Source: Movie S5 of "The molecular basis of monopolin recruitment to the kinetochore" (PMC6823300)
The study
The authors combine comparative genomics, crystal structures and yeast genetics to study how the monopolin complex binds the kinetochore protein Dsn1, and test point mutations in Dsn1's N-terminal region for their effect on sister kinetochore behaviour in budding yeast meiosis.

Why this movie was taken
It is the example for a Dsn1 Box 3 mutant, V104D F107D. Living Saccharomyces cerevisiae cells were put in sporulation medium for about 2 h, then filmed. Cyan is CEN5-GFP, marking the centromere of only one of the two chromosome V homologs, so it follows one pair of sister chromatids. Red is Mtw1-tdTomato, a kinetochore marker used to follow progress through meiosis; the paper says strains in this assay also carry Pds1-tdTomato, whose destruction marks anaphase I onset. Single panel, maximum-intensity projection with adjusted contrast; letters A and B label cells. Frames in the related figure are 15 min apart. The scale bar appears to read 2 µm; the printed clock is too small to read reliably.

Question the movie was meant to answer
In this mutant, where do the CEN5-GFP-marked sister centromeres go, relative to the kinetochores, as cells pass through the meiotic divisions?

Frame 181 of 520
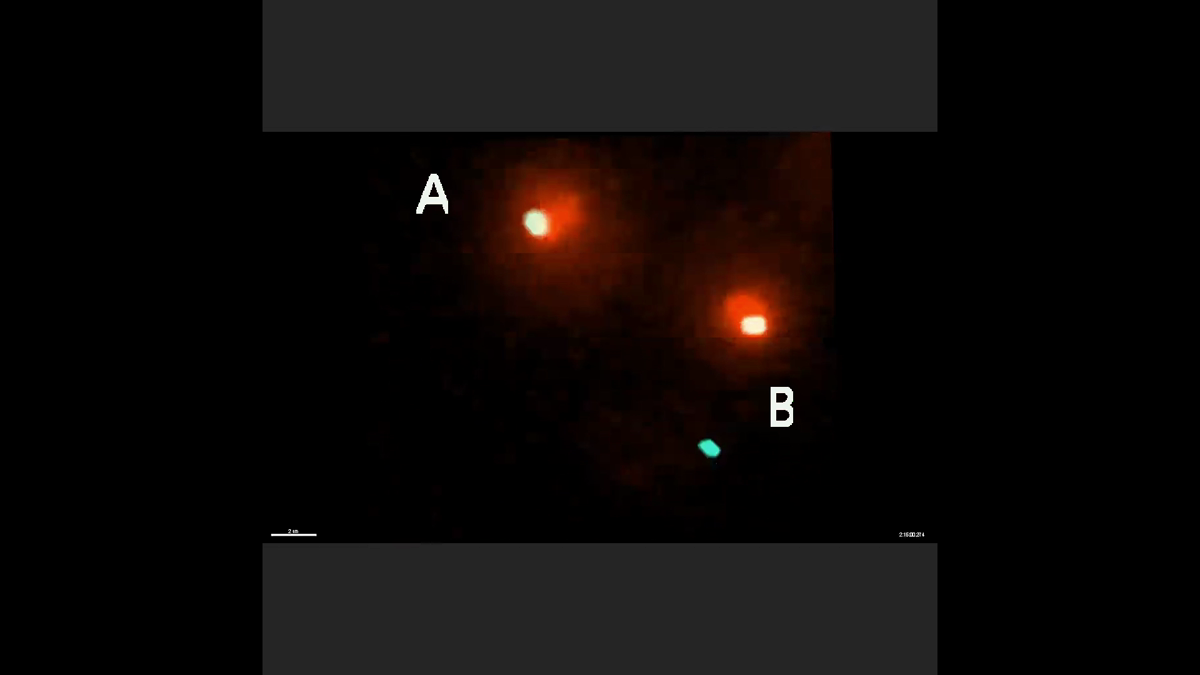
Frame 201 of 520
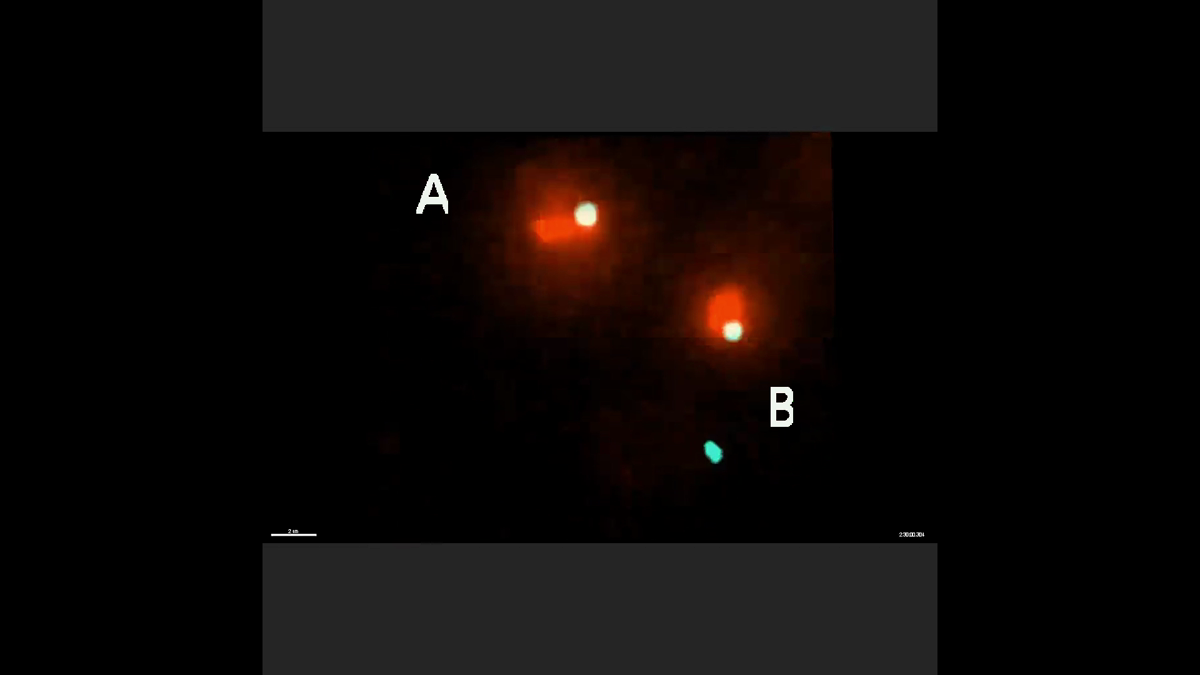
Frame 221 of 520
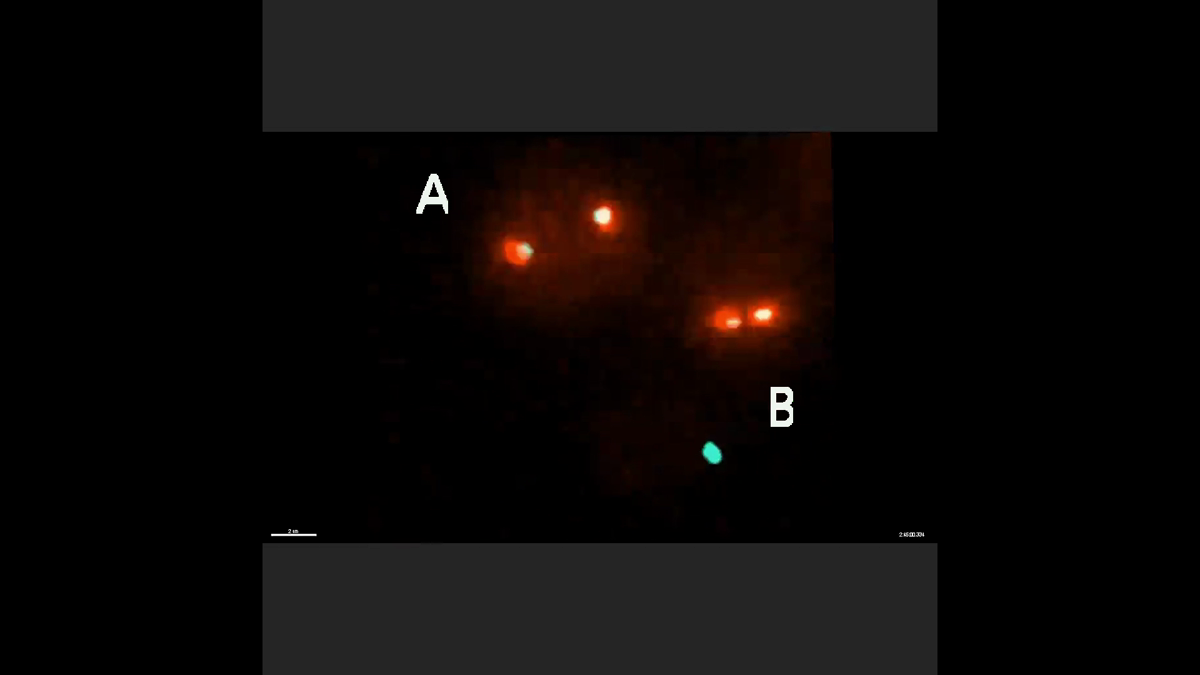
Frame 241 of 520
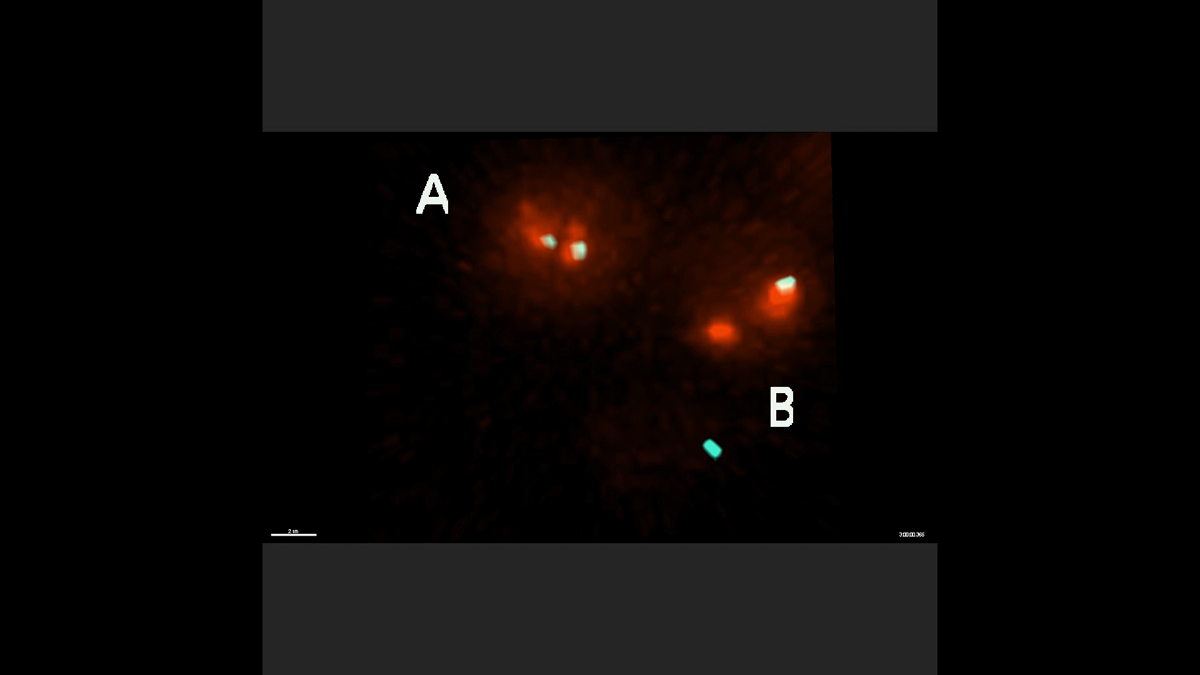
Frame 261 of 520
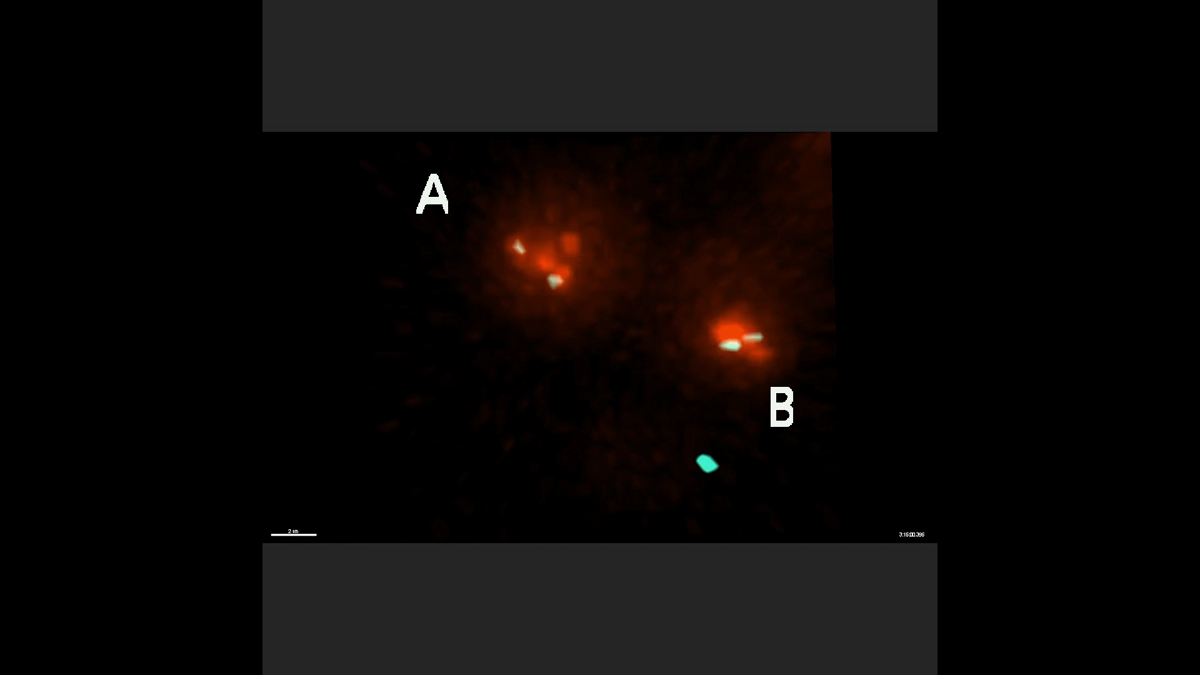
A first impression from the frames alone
Cell B's tagged sisters look split, then together at one pole, then split again. Seen: at frame 221 two CEN5-GFP foci sit on two Mtw1 masses only about 1.6 µm apart. At 241 the masses are about 3.2 µm apart and just one carries GFP. That focus is large and lies on the outer side of its mass, while the other mass has none. At 261 two foci are visible again, about 1 µm apart. Inference: frame 221 may be a late metaphase I spindle with bioriented, cohesin-tethered sisters. One attachment then gave way, both sisters went to one pole, and meiosis II split them. That would be a tug-of-war resolving into co-segregation, so a split seen at first separation would not predict final fate. The plainer reading is opposite-pole segregation with one sister undetected at 241. The large focus at 241 mildly favours two sisters together.

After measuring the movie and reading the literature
Sister centromeres appear split, together, split again
In one of the two labelled mutant yeast cells, at one timepoint, the tagged sister centromeres change from two dots to one bright dot and back to two, and the movie's clipped display cannot tell a real reunion from one dot too dim to see.

In budding yeast meiosis I, both sister centromeres normally go to one pole. Dsn1 Box 3 mutations weaken monopolin binding, so sisters often attach to opposite poles while cohesin still ties them. The first reader saw cell B's tagged sisters split, come together at one pole and split again, and proposed a tug-of-war ending in co-segregation.

The tests that would decide this cannot be run here: raw, unclipped intensities, a spindle-pole marker and faster imaging. What is seen is in 1 of 2 labelled cells, at 1 of 26 timepoints, 15 minutes apart. At 2:45 each of two kinetochore masses, about 1.5 µm apart, carries a focus. At 3:00 the masses are about 3.4 µm apart and only one has a focus. At 3:15 there are two foci again. Nothing is visible on the empty mass.

Does the lone focus hold both sisters? Its signal is 1.10 times the preceding pair's sum. But the display is clipped, single-sister signals changed at least 1.54-fold in 12 of 28 steps, and at t18-t19, with four masses apart, one focus again matches the pair sum (1.05 and 0.96) before two reappear. Brightness cannot decide.

Other evidence is split. The likely pairing of meiosis II masses puts one focus on each spindle, favouring opposite poles, though this is inference. Against a merely unseen sister, 11 of 12 early cell-timepoints in this movie show both foci, t13 being the exception; losses are common only later. The authors' opposite-pole score for cell B helps little, because their rule uses the first Mtw1 separation, possibly the timepoint before. I give an unseen sister about 50%, and both sisters on or near one mass about 45%.

Two of five other movies show looser likenesses: S1 cell B, where a faint trace remains on the other mass, and S8 cell D, whose masses merge together with its foci. S9 cell A keeps two foci throughout.

If the reunion is real, it is mostly known. The source paper reports frequent splitting and re-association before final Mtw1 separation in Box 2 mutants and attributes it to retained centromere cohesion; PMC6547162 and PMC6426077 describe bioriented sisters held within 2 µm. I viewed Figs 3, 4, 5 and 7 and read the supplement text; the Fig. S7 image could not be opened. What is left is one possible Box 3 case and a caution that a single 15-minute timepoint can change a score. The cause, including any attachment giving way, is untested.

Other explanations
(1) Both sisters on or near one mass at t13, by recoil under retained centromere cohesion or by co-segregation: about 45%. For: sum match, large area, empty left mass, few early losses; the paper describes frequent splitting and re-association before final Mtw1 separation in Box 2 mutants; S8 D splits, merges and is captioned same-pole. Against: the same sum match at t18-t19; meiosis II pairing; S8 D merges when its kinetochore masses also merge, unlike B at t13. Brief recoil and true co-segregation are not separable here. 'One attachment gave way' and 'tug-of-war' are untested.
(2) Cell rotation and z projection misplacing foci: about 5%. The cell turns between t12, t13 and t14, but a 3.4 µm gap at t13 makes overlap of sisters on separate masses unlikely.

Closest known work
Nearest: PMC6823300 (source, opened): same assay, reports splitting and re-association in Box 2 mutants and explains it by retained cohesion. Left as new at most: one Box 3 cell with one timepoint in which a lone focus sits on one of two separated masses.
PMC6547162 (opened): when monoorientation is lost, split CEN5 foci stay within 2 µm in anaphase I because pericentromeric cohesin holds them. Differs: scores maximum distance, not later co-segregation.
PMC6426077 (opened): mam1Δ sisters biorient but cohesion persists; discusses centromere breathing. Differs: no 2-1-2 sequence in the passages read.
PMC3701701 (opened): Dsn1 lacking its N-terminal 110 residues; sister dots frequently split in cells with anaphase I-like spindles and undivided nuclei. Differs: fixed cells, no order of events.
Toth 2000, Rabitsch 2003 and Petronczki 2006, cited by the source, were not opened.

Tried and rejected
Counting sisters by summed focus signal: rejected (clipping; 12 of 28 steps vary 1.54-fold or more; t18-t19 gives the same match). Looking for a hidden focus at t13: none, but the cut-off means this does not exclude one. Drop-out rate: run after the first draft; early losses are rare in this movie, which went against my reading, and I lowered it from 60% to 50%. Tracing meiosis II pairs: favours opposite poles, ambiguous. Using the caption as an independent verdict: downgraded, since it may rest on t12. First clock crop missed the clock, corrected in a check.

